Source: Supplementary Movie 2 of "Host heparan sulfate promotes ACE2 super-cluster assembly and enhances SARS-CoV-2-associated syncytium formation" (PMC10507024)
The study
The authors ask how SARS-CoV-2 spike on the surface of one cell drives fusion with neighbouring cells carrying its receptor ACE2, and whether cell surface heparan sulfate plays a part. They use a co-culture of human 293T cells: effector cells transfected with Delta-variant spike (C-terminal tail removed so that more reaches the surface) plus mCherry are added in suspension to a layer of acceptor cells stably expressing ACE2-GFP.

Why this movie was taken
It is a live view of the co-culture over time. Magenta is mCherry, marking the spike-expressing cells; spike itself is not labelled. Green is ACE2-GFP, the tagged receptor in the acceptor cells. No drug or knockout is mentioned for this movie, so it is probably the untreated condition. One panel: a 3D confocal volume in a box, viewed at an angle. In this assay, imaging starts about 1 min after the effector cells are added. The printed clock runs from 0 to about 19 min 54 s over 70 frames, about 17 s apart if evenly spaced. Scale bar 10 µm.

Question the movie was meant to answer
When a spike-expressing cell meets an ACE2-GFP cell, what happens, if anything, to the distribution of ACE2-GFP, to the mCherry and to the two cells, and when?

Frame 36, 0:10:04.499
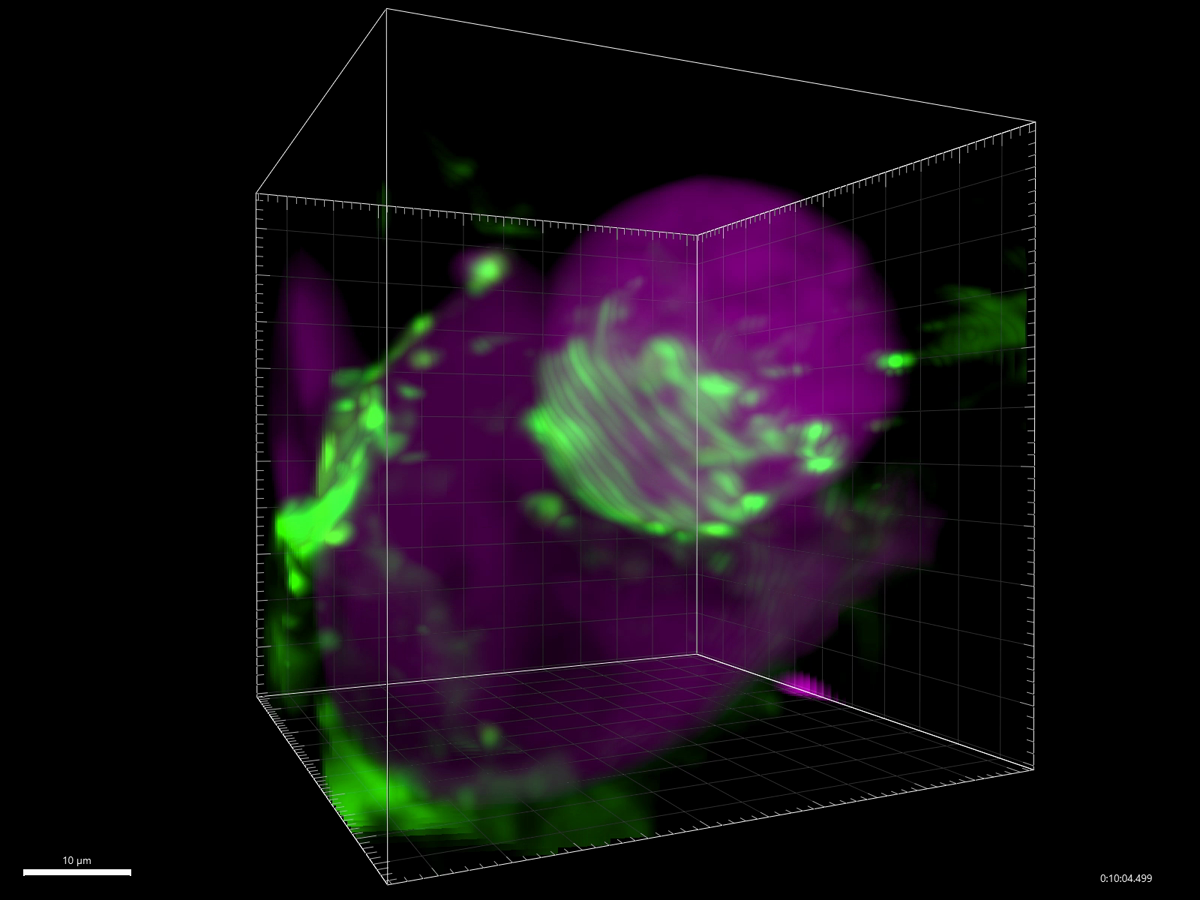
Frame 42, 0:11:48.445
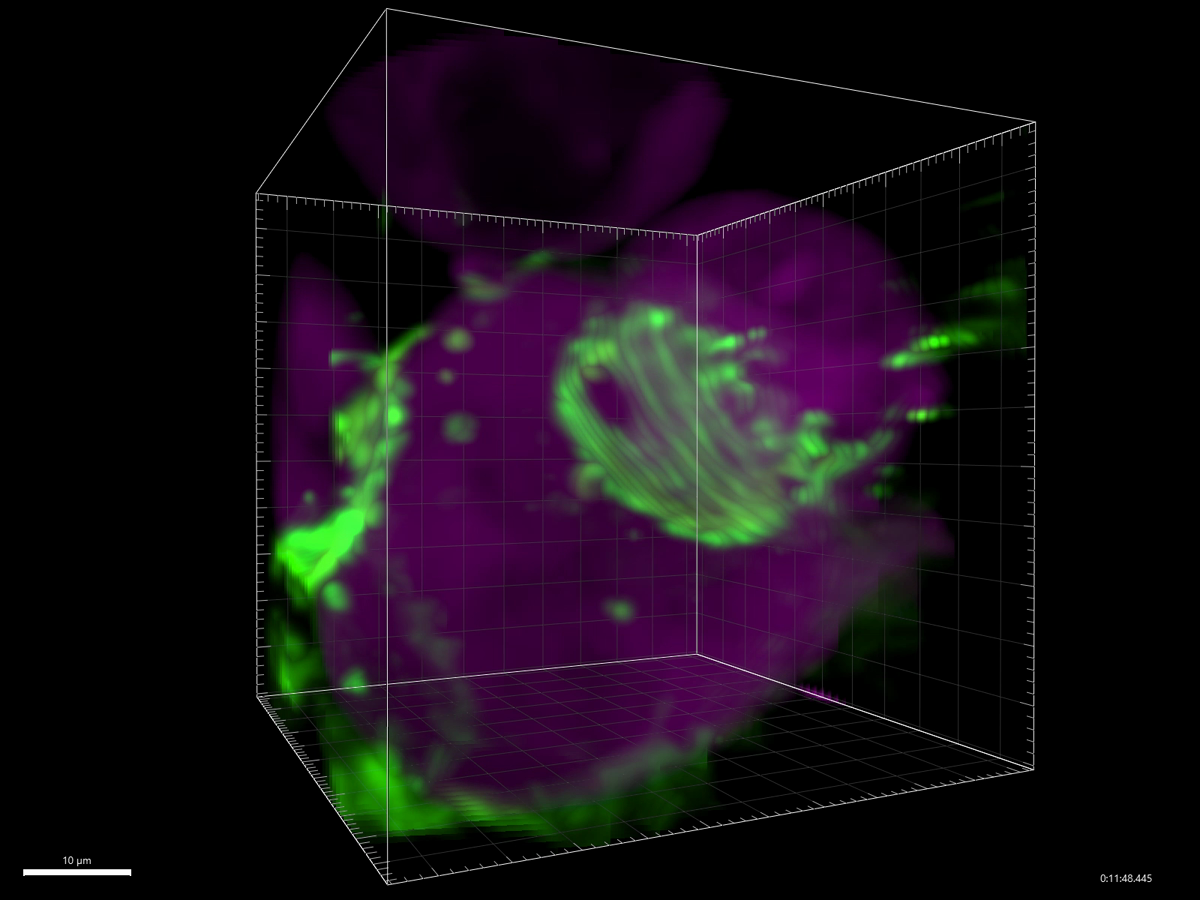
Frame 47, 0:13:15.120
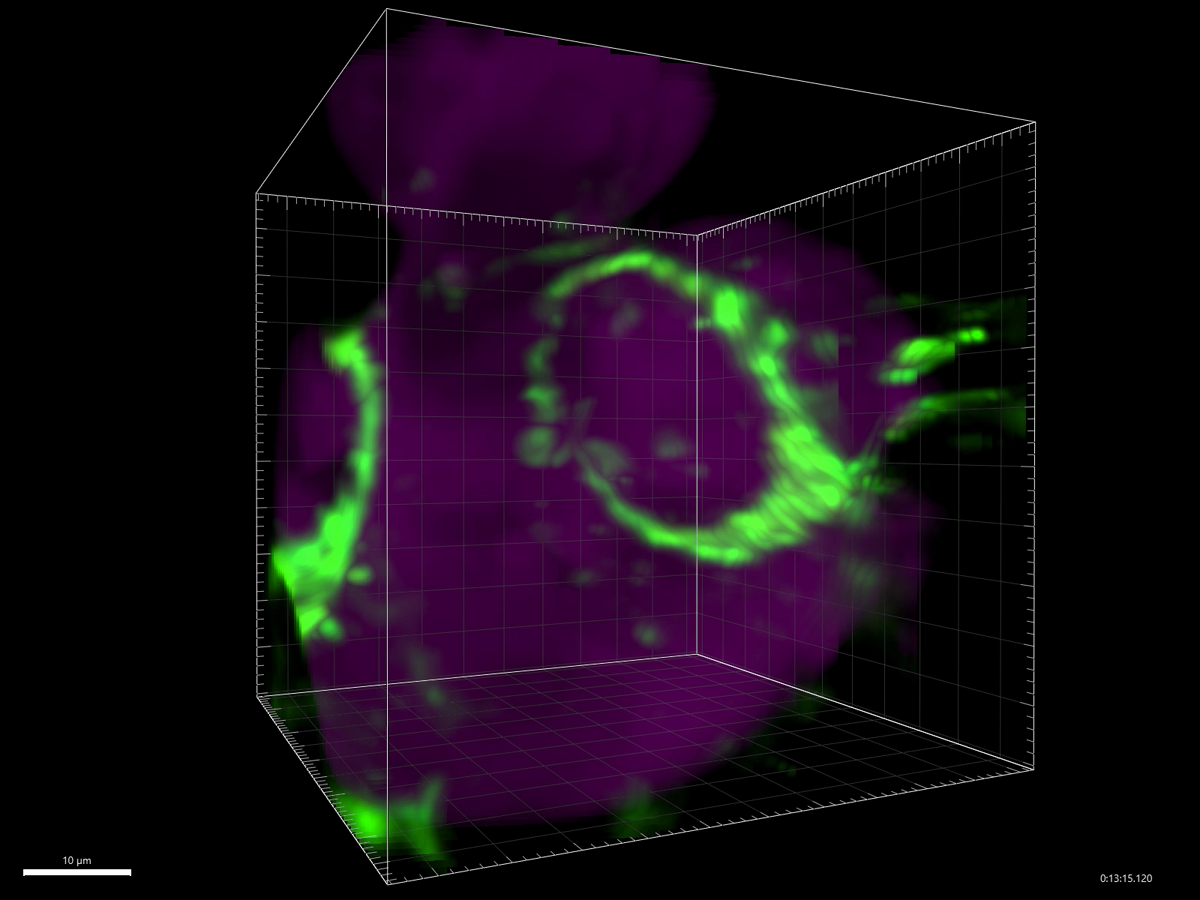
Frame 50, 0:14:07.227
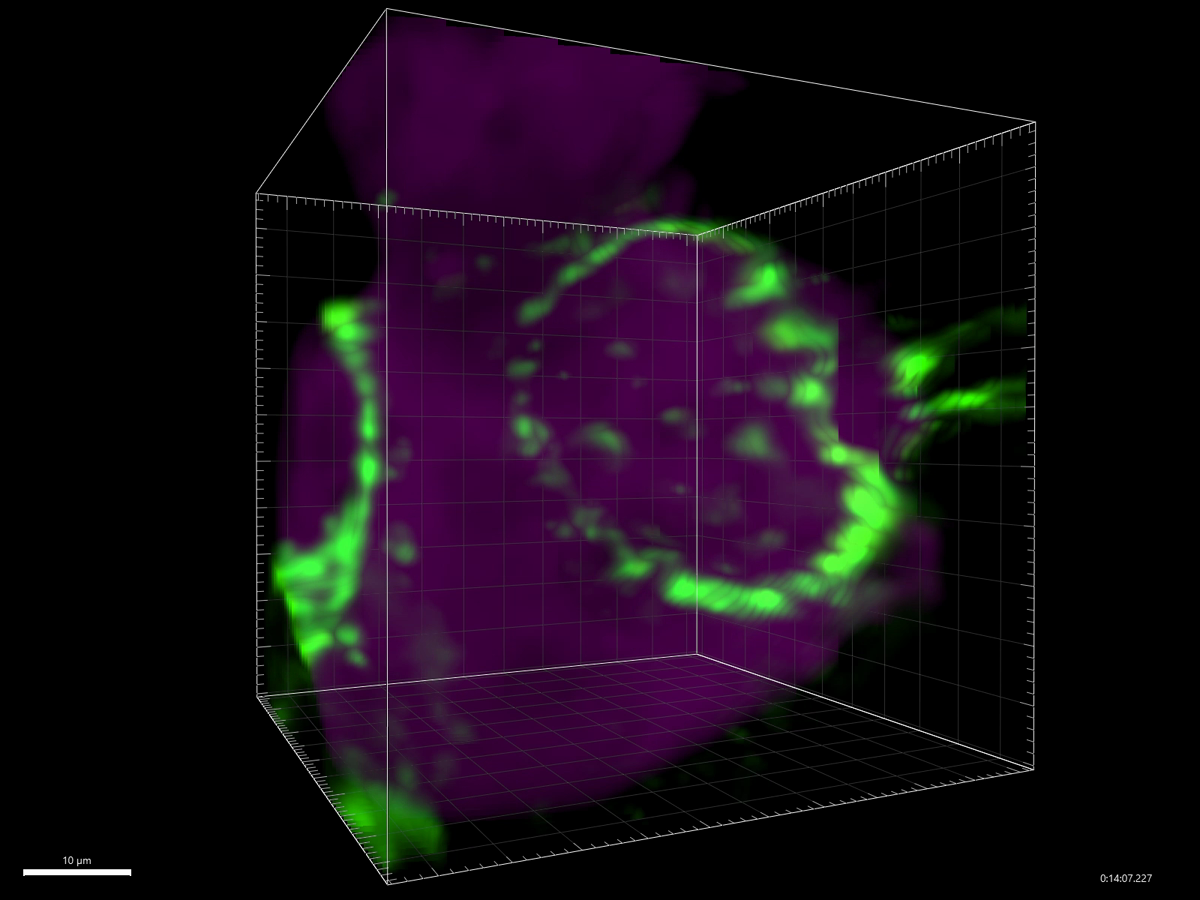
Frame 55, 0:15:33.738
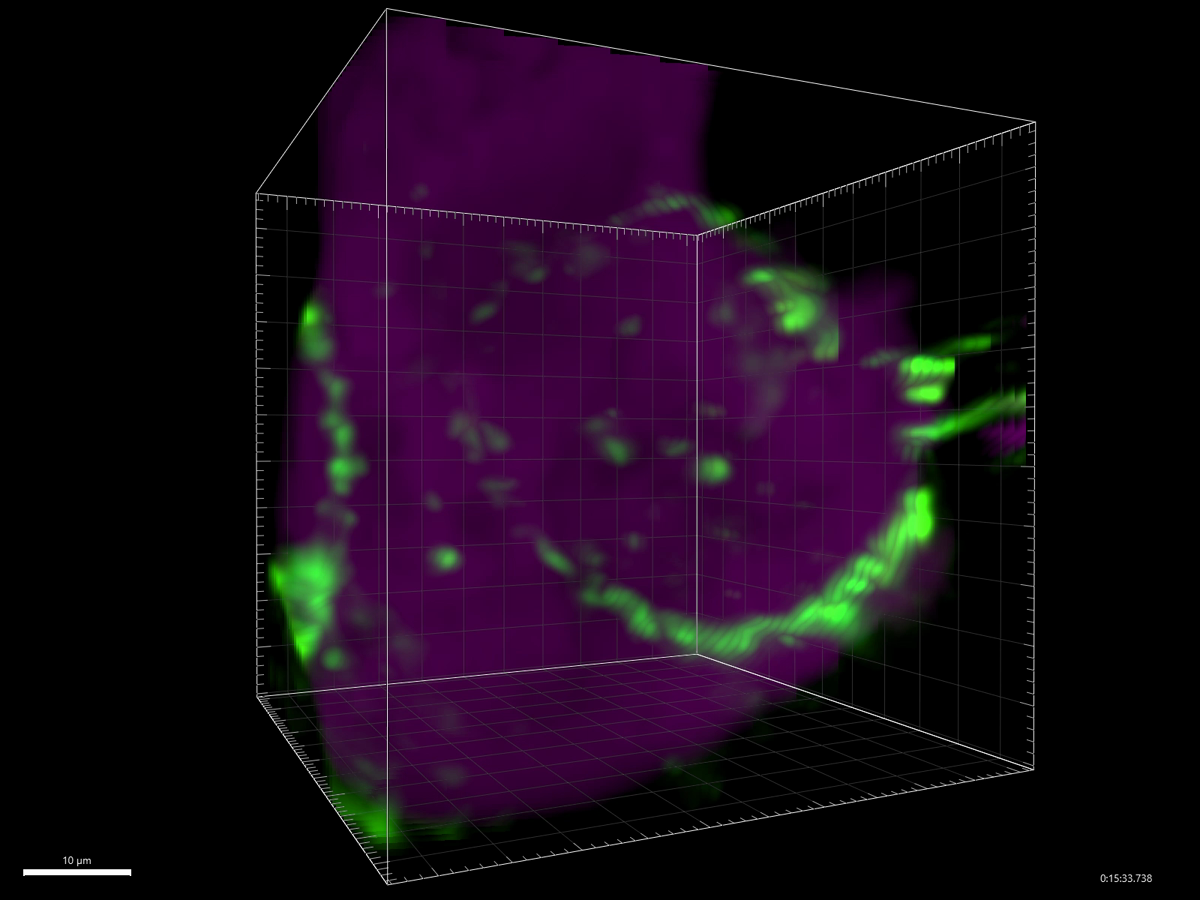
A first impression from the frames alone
One off-centre opening takes over the whole contact and sweeps ACE2 into a bright rim. Frames show a single clear gap at 11:48, near the sheet's edge on the acceptor-body side, not at its centre. It widens to about 28 µm along its longer dimension by 13:15 and 36 µm by 14:07. The nearby edge becomes a thin rim almost at once, while the remaining sheet is pushed toward the opposite side. No competing gap of similar size is resolved although the sheet covers hundreds of square µm. Inference: pore dilation past a threshold is rare and then self-sustaining, driven by membrane or cortical tension, and the crosslinked receptor layer moves with the fused edge instead of dispersing. Why it starts off-centre is unexplained.

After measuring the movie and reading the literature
One fusion hole opens and gathers the receptor
In the one contact seen face-on, a single off-centre hole opened between a spike cell and its ACE2 neighbour at about 11.5 minutes and gathered the receptor layer into a ring; this spike cell's red dye began to drain only then, so the red already in the neighbour probably came from another cell.

A spike-expressing cell sits on an ACE2-GFP cell, and receptor gathers into a sheet between them. The paper's one live movie gives one contact seen face-on, so every claim here is one event.

In it, the first reader's description holds. Several places in the sheet are thin at 692 s; one clears by 709 s and no other follows. The gap lies to one side in projection and its long axis grows from 64 to 178 px in three frames, and its diameter reaches about 360 px by 14:07. Up to frame 47 the sheet loses 36% of its area but 10% of its summed green, so receptor is mostly moved to the rim. Later the rim breaks up, and part of it is cut by the volume wall.

The gap is very probably a true opening. With no membrane dye, mCherry must serve as the test: the effector holds its red to 658 s and then falls toward the acceptor's level as the gap opens.

The proposed cause is untested. One event cannot show rarity, a threshold or tension, and a tilted, curved sheet weakens the off-centre claim. Where the sheet was thinnest earlier is not where it opened. Micrometre sizes are uncertain about 1.7-fold because the movie and Fig. 4d bars disagree.

Timing gives the more useful result. The acceptor starts to redden at 415 s, labelled F3 in Fig. 4d. The effector under study shows no loss then: 105.7 before, 108.9 during, 113.9 later, with an SD of 5.6. So it was probably not the main source. The left effector fades from the same time and is the best visible candidate, but its fall is slower than the acceptor's rise, continues without a matching gain, and may include movement out of the volume. A saturated or unseen third cell remains possible. If this reading is right, mixing and visible opening at this contact are about 17-34 s apart, not 294 s.

The source paper already shows the pore at 708 s and the ring at 830 s and suggests actin force. Supplementary Figs 4 and 5 add fixed cells and actin, not gap kinetics. An earlier paper links spike/ACE2 pore dilation to cluster retraction. The finding is therefore largely in print as images. What remains is a measured description of one event and a reason to remeasure mCherry loss, effector by effector, in the raw volumes.

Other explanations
1. ACE2 clears while both membranes stay intact (about 5%). For: no membrane dye. Against: effector and acceptor red converge within about 50-100 s of the gap.
2. Several sub-resolution pores merge first (about 35%, open). For: several thin spots at frame 41 and 17 s sampling. Against: only one clears and its area grows smoothly.
3. Off-centre is a viewing effect of a curved, tilted sheet (about 35%). Against, by eye: Fig. 4d's other camera also places the arrowheaded pore to one side.
4. Rim brightness is only overlap of an edge-on sheet (about 20%). Against: summed green is largely kept to frame 47. For: clipping at the wall and later loss.
5. This effector did supply the 415 s leak through a tiny pore (about 20%). Against: no loss of its red, and the effector-to-acceptor ratio stays 2.1-2.6 from 519 to 675 s. For: the cap dips to 101 at 519 s before recovering, within noise; display gamma is unknown.
6. The first mCherry came from neither visible effector: the saturated lower-right cell, whose loss could not be seen, or a cell outside the box (about 30%).
7. Bleaching or clipping explains the red traces (<5%): the right effector is flat near 110 of 255 for about 10 min.

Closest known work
Nearest opened paper apart from the source: PMC8104966 (passages). Same: live spike/ACE2 synapses in U2OS cells, with pore dilation in most examples following retraction of a spike cluster toward the ACE2 cell interior. Differs: the passages read do not describe one off-centre gap sweeping ACE2 into a rim.
PMC10507024 (opened, source): same event, pore and ring shown.
PMC10081376 (opened passages): preprint with the same statements.
PMC7244324 (opened passages): reovirus p14 and actin; cites enlargement and inhibition of pores by actin.
PMC2646142 and PMC7615193: not opened, search summaries only; pore expansion by FAST endodomains, and tension favouring late stages.
Left as new: only the count, position, growth curve and green balance for one event, and the doubt over which cell leaked first. C. elegans fusion apertures are a lead from memory; one search did not find them.

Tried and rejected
ACE2-only clearing: made unlikely by red equilibration. A second competing opening: local-minimum search finds the real gap but no other. Long-standing thin spot as predictor: contradicted in frames 36-40. Left effector simply sliding out sideways: its side edge stays roughly in place to frame 43, but its top edge moves, so partial exit is not excluded. Automated hole filling fails from frame 46; ray casting replaced it and is unreliable on some sides after frame 48. Bleaching and frame repeats not found. Starting-position statistics: impossible with 1 contact.

